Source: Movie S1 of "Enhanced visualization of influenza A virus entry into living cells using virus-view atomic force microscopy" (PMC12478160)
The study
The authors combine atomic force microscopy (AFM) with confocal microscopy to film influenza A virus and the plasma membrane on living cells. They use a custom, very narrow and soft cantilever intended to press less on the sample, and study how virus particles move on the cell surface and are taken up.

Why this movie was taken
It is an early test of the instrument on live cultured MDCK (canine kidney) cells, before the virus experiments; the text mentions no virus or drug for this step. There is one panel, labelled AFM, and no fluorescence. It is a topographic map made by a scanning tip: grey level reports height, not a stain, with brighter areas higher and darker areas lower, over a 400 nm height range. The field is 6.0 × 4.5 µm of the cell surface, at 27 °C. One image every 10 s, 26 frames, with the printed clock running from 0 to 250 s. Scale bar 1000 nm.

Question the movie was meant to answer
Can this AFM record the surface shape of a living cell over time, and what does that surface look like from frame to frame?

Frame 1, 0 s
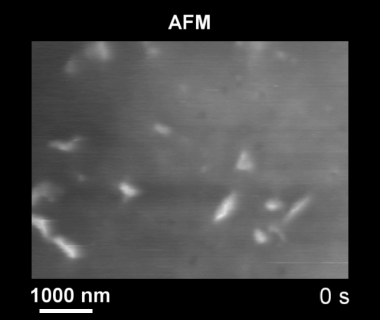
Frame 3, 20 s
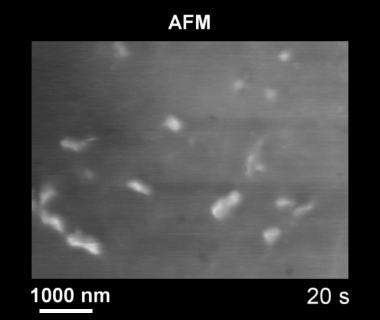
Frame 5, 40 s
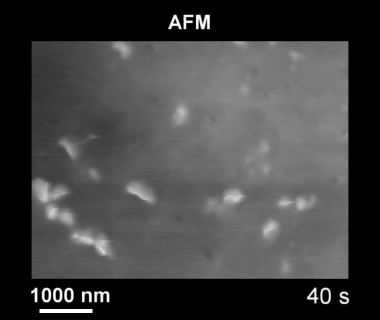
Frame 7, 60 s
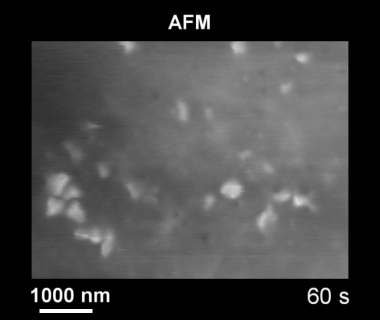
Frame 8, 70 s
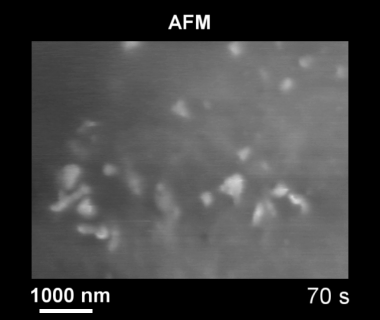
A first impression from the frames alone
Shallow depressions are repeatedly replaced by brief bumps at nearly the same place. Seen: depressions about 0.1–0.2 µm wide, some open for tens of seconds, give way within one image to bumps about 0.2 µm wide (about 20, 40, 50, 170, 180 and 200 s); most bumps sink within 10–30 s. Cleanest case: a pit visible from 0 to 40 s is covered at 50 s and the cover is low by 60 s. The pit covered at 200 s has lost its bump by 220 s. Established: in COS-7 cells, actin-driven swellings cap closing clathrin pits. Inference: the resting MDCK apical membrane may close pits the same way, but with narrower and sometimes shorter caps, perhaps because it is under different tension or uses another coat. New microvilli starting beside pits are an alternative. If real, this is a baseline event that could be mistaken for a virus-induced response in the later experiments.

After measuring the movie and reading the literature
Small surface pits are capped by brief bumps
On a resting kidney cell, some small dents in the surface are covered within one or two images by a short-lived bump, which matches the last step of ordinary clathrin uptake that this same paper already reports.

What cannot be tested comes first: Movie S1 carries no fluorescence, so no coat or actin was seen at its pits. The observation is measured; its cause is inferred from the paper's labelled movies.

Cells take up material through small clathrin-coated pits, and AFM work in COS-7 cells showed an actin-dependent swelling covering such pits (PMC5953504; PMC10393992). The first reader saw dents in resting MDCK membrane replaced by brief bumps and proposed the same process.

The observation holds. One pit is trackable from 0 to 40 s; at 50 s a 78 nm bump stands there, falling to 41, 22 and 8 nm over the next three images. Another, open from 150 to 190 s, lies under an 84 nm bump at 200 s that is nearly flat by 220 s. After drift correction, 11 of 26 tracked pits ended under a raised site, against about 1 expected at matched flat sites, and the reversed movie gave 0 of 22. Only 5 of the 11 are clean by eye; 3 are faint and 3 are encroaching neighbours. Fifteen pits had no bump in the next image. A looser threshold leaves a small reverse signal, 5 of 44 against 1.5. The 170 s event was not recovered, and the 20 s cap lasted about 40 s.

The sequence repeats in 3 of 3 other movies, including after EIPA, with small counts in some. Movie S5 carries clathrin. There, 4 of 4 capped pits sit on a clathrin spot that fades after capping, and none has virus nearby. With looser detection it is 6 of 8. Many uncapped pits carry clathrin too (6 of 10), so clathrin marks pits generally and does not single out capped ones. Ordinary clathrin pit closure is the best explanation, at about 85%.

It is not new. The paper states that similar bulges close clathrin pits in MDCK cells without virus, shows one in SI Fig. S9, averages ten in Fig. S12, and compares their volume with virus events in Fig. 4D. The worry that baseline caps might be mistaken for a virus response is thus already addressed there. What is left is that the event can also be seen in the unlabelled 27 °C movie, where the authors mention only protrusions.

One pit capped at 60 s kept its protrusion to about 110-120 s. Microvilli are reported to grow beside coated pits (PMC13200699). One unlabelled event cannot test that.

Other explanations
1. Chance, flickering protrusions landing on dark noise: about 3% for the set (11 vs 0.98; reverse 0 of 22). Likely for the 3 encroachment cases and possible for the 3 faint ones.
2. Scanner artefact (dark overshoot, line noise): about 2%. Pits are at least 9 px from protrusions, last several frames, and 111 pit detections in S5 are enriched for clathrin (7.8 vs 1.6, p about 1e-8, frames pooled so not independent).
3. Caveolae or another coat: about 5% for capped pits. COS-7 caveolae are 80-120 nm and open over 400 s; widths here overlap. The 2 of 8 low-clathrin caps in S5 leave room for this or for false detections.
4. New microvilli beside coated pits: about 5% for bumps gone in 10-40 s; open for the one lasting about 60 s. Not exclusive of the main explanation.
5. Macropinocytic ruffles: about 2%. Capping is still found after EIPA, 4 of 12 vs 0.07, on small counts.

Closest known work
PMC12478160 (source, opened): nearest. Same MDCK cells, instrument and event, with clathrin label, at 37 °C and 5 s. Left as new: only that it can also be seen in the unlabelled 27 °C Movie S1.
PMC5953504 (opened in passages): HS-AFM in COS-7; actin-dependent swellings cap 54.9% of clathrin pits, 378 nm wide and 38 nm high, vs about 130-215 nm and 35-84 nm here.
PMC10393992 (opened in passages): CIP4-dependent one-sided bulge closes about 70% of COS-7 pits.
PMC13200699 (opened in passages): microvilli grow from one side of apical coated pits in LLC-PK1-CL4 cells and intestine, by fluorescence; bears on the single long-lived cap.
PMC6593877 (not opened, abstract opening only): SICM with confocal of clathrin pits.

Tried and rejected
A first run on the other movies gave no output; a faster version reproduced Movie S1 (11/26 vs 1.04). My first clathrin montage showed only 3 of the 4 S5 events; all 4 were then measured, with virus signal, plus the looser set, where 2 of 8 lack clathrin. Chance overlap and dark overshoot rejected as the general cause. A capped-versus-uncapped clathrin difference was looked for and is weak, so not claimed. A claim that caps here are narrower than in COS-7 because of tension is not kept: tip, temperature and measurement differ. Late bump lifetimes were not trusted where the tracker jumps to neighbours.

